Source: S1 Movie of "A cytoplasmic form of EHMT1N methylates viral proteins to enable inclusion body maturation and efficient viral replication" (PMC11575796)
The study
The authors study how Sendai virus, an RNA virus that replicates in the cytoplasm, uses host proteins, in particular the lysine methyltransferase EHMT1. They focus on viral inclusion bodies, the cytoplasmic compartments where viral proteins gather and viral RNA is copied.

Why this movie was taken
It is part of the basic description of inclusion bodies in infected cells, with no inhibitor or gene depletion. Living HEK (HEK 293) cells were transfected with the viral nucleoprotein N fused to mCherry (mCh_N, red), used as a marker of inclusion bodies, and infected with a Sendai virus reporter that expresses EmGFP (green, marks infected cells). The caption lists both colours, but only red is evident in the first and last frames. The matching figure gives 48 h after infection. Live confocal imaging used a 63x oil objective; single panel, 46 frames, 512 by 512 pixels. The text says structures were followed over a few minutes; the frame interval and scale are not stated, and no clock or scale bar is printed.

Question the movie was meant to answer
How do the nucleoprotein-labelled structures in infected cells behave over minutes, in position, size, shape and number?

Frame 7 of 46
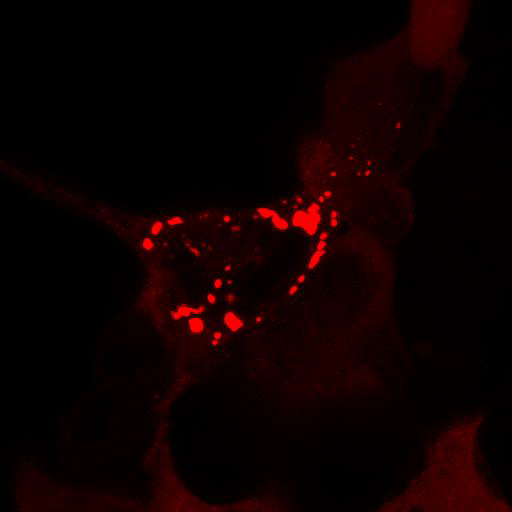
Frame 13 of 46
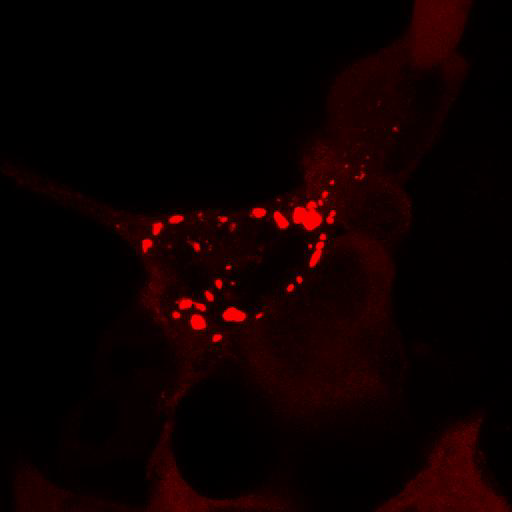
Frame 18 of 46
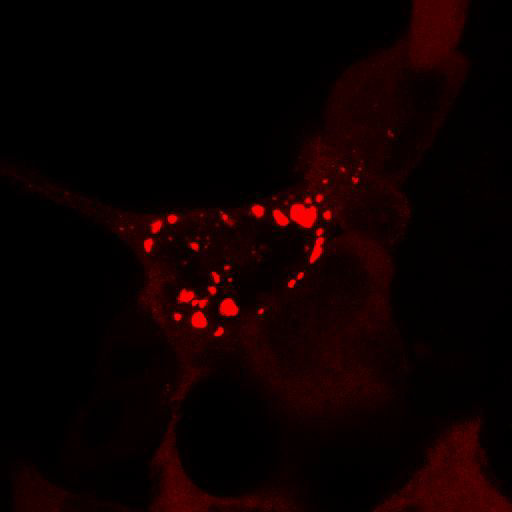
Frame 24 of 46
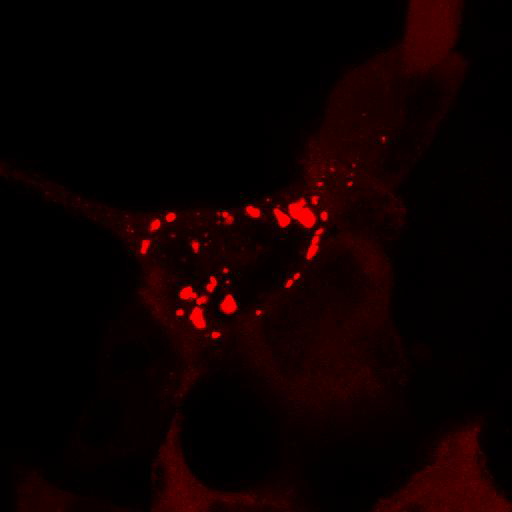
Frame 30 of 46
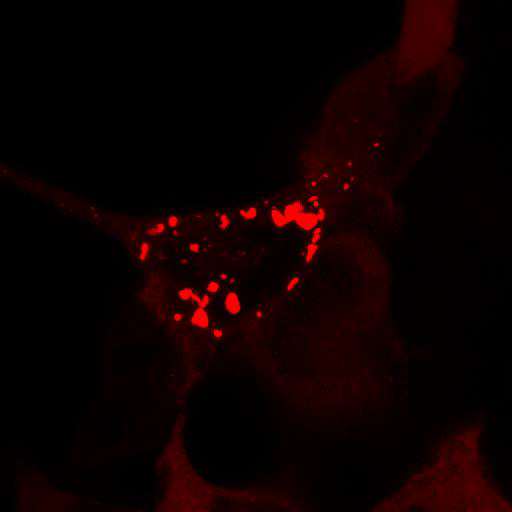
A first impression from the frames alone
Fusion competence differs widely between bodies of one cell and does not follow size simply. Seen: two small bodies below the large lower ones become one compact body in about two frames. Two similarly small puncta beside the largest body take about nine frames to go from bar to sphere. Two small beads in the lower right-hand arc join by about frame 27, never round up, and part again at frames 43-44. The largest body keeps a notch for tens of frames. Established: for droplets of the same material, relaxation time should scale with size. Inference: bodies may differ in viscosity, age or composition (for example nucleocapsid content or the N to P ratio), or some carry a surface barrier. Confinement or focal plane could explain part of it. A mixed population of liquid and more gel-like inclusions would matter for which of them replicate RNA.

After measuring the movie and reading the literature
Touching virus bodies merge at different speeds
In one Sendai-virus-infected cell, three of four closely followed pairs of small viral inclusions merged into one compact body, after about one to eleven frames, and the fourth stayed a dumbbell; the movie cannot say whether material, pulling, confinement or depth overlap is the cause.

What the movie cannot test comes first: material, confinement, pulling and depth. It is one plane of one cell with one visible channel, no FRAP, and no second movie.

Sendai virus inclusion bodies in this cell move, touch, join and come apart. The claim was that contacting pairs differ widely in fusion, without following size. Among four followed small pairs the outcome does differ. Three of four become one compact, lasting body: the pair below the large lower bodies in about one to two frames, a pair at (212,282) in five to seven, and the pair beside the largest body in nine to eleven, about half of that as an unmoving dumbbell. The fourth, in the right-hand arc, joins at frame 26 and stays two to three times longer than wide for 14-17 frames. Combined sizes are 75-110 pixels and do not order the outcomes. At about 13 s per frame, inferred from Fig 7A, this spans under about 26 s to about 200 s. More broadly, only 4 of 13 or 4 of 12 small merges round up, depending on threshold, and 27 of 47 merged states end in separation.

Several measurements go against a stronger statement. Red detail is nearly pixel-doubled and bright bodies are saturated. At the highest threshold the fastest pair is not clearly round, and the arc pair reads as two objects from sampled frame 38 on. The second pair's area rebounds after falling. The largest body is not one stalled fusion: its early outline fills in, a neighbour touches it at frames 25-27, and the joint object is sometimes two and sometimes one.

On cause, the arc pair's lower bead had rounded alone in six frames, which argues against a permanently stiff body. But my own confinement argument failed: every arc entry of that size is the same pair. Bodies are longer before splits, median 3.08 against 1.50, yet any touching pair would look so. Pulling is therefore an analogy with vesicular stomatitis virus, where intracellular forces stretch and split inclusions and nocodazole leaves them round. Hardening with age and size, known in rotavirus, stays possible.

The source paper reports heterogeneous shape, coalescence and fission from this movie, with arrows on two of these regions; Fig 2, S2 and S7 add fixed images or counts. No comparison of fusion times was found. What remains is a small, unreplicated description: four pairs, one cell, cause unknown.

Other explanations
1. Different material (age, nucleocapsid content, N:P ratio, EHMT1/N methylation). About 15%. For: size does not order 4 of 4 followed pairs; rotavirus viroplasms lose fluidity with age and size; Ebola NP that cannot bind RNA recovers more in FRAP; EHMT1 is in all large but not all small inclusions; fixed N+P inclusions look rounder than N+P+L ones in Fig 2D-F, by eye. Against: n=4, one cell, no composition channel, and the slow bead had itself rounded.
2. Depth overlap or out-of-plane motion, so C and the largest-body contact are neighbours that never fused. About 25% as main cause. For: one plane, pixel doubling, saturation; C shows two objects at threshold 200 in sampled frames 38-46 and has no area loss; area of B rebounds. Against: shallow neck (0.04-0.12) for 11 frames with steady intensity, about 19,000-21,000, though clipping weakens that test.
3. Threshold, compression and noise alone. About 10%. For: log-AR noise SD 0.11-0.19 per frame; AR of A at threshold 200 is barely informative; the parting of C moves with threshold. Against: C stays long through frame 36 at four thresholds while D rounds at 90-160.

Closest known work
Nearest, opened at passages: PMC6123442 (VSV): inclusions fuse within minutes, are elongated by pulling forces, split and re-round; nocodazole leaves them round. Same: fusion, deformation, fission. Differs: virus, P marker; no size-matched fusion times in the passages read. What is left as new here: only the spread of rounding time among 4 Sendai pairs in one cell.
PMC11575796 (source, opened at passages): same cell; fusion, fission, heterogeneity; no timing comparison found.
PMC9239117 (human metapneumovirus, opened at passages): fusion and fission counted over 10 min; no per-pair relaxation time seen.
PMC8561643 (rotavirus, opened at passages): late, larger viroplasms less spherical, slower FRAP, diol-resistant, only some smaller ones dissolving at 12 h; nearest on mixed material states, different virus family.
PMC10288931 (Ebola, opened at passages): liquid organelles; RNA-binding-deficient NP recovers more.
PMC11392044 (PIV5, opened at passages): only some inclusions take up nascent RNA label; fusion inferred from counts.
Abstracts only, not opened: PMC9524669 (HPIV3, vimentin and acetylated tubulin in inclusion fusion), PMC6367235 (HPIV3 cofilin), PMC3479128 (rotavirus viroplasm fusion, microtubules), PMC6964908 (poxvirus factories mix poorly after collision), PMC10531356 (RSV hardening).

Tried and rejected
Arc-versus-elsewhere shape as evidence of confinement: rejected, 22 of 22 arc entries are pair C. Longer shape before splitting as evidence of pulling: real difference but not discriminating. Fixed-radius moment tracking for A (after about frame 16) and B: drifted onto neighbours, replaced by connected components. Exponential fit for C gave amplitude 0; fit for B (8.3+/-3.5 frames) mixes dwell and relaxation and is not a material time. Event E at (227,217): area 114 to 58 to 112 px, not one clean fusion; it counts as rounded after 20 frames at threshold 120 and as split at 160. Material exchange in the largest body: suggested by about 149+393 becoming about 320+260-270 px, but unreliable in one saturated plane. Fission product F reached AR 1.07 at frame 16 but later returned to 1.4-1.7, so it does not show simple relaxation. Capillary velocity not computed. Mis-aimed crops (third sheets of) ignored.

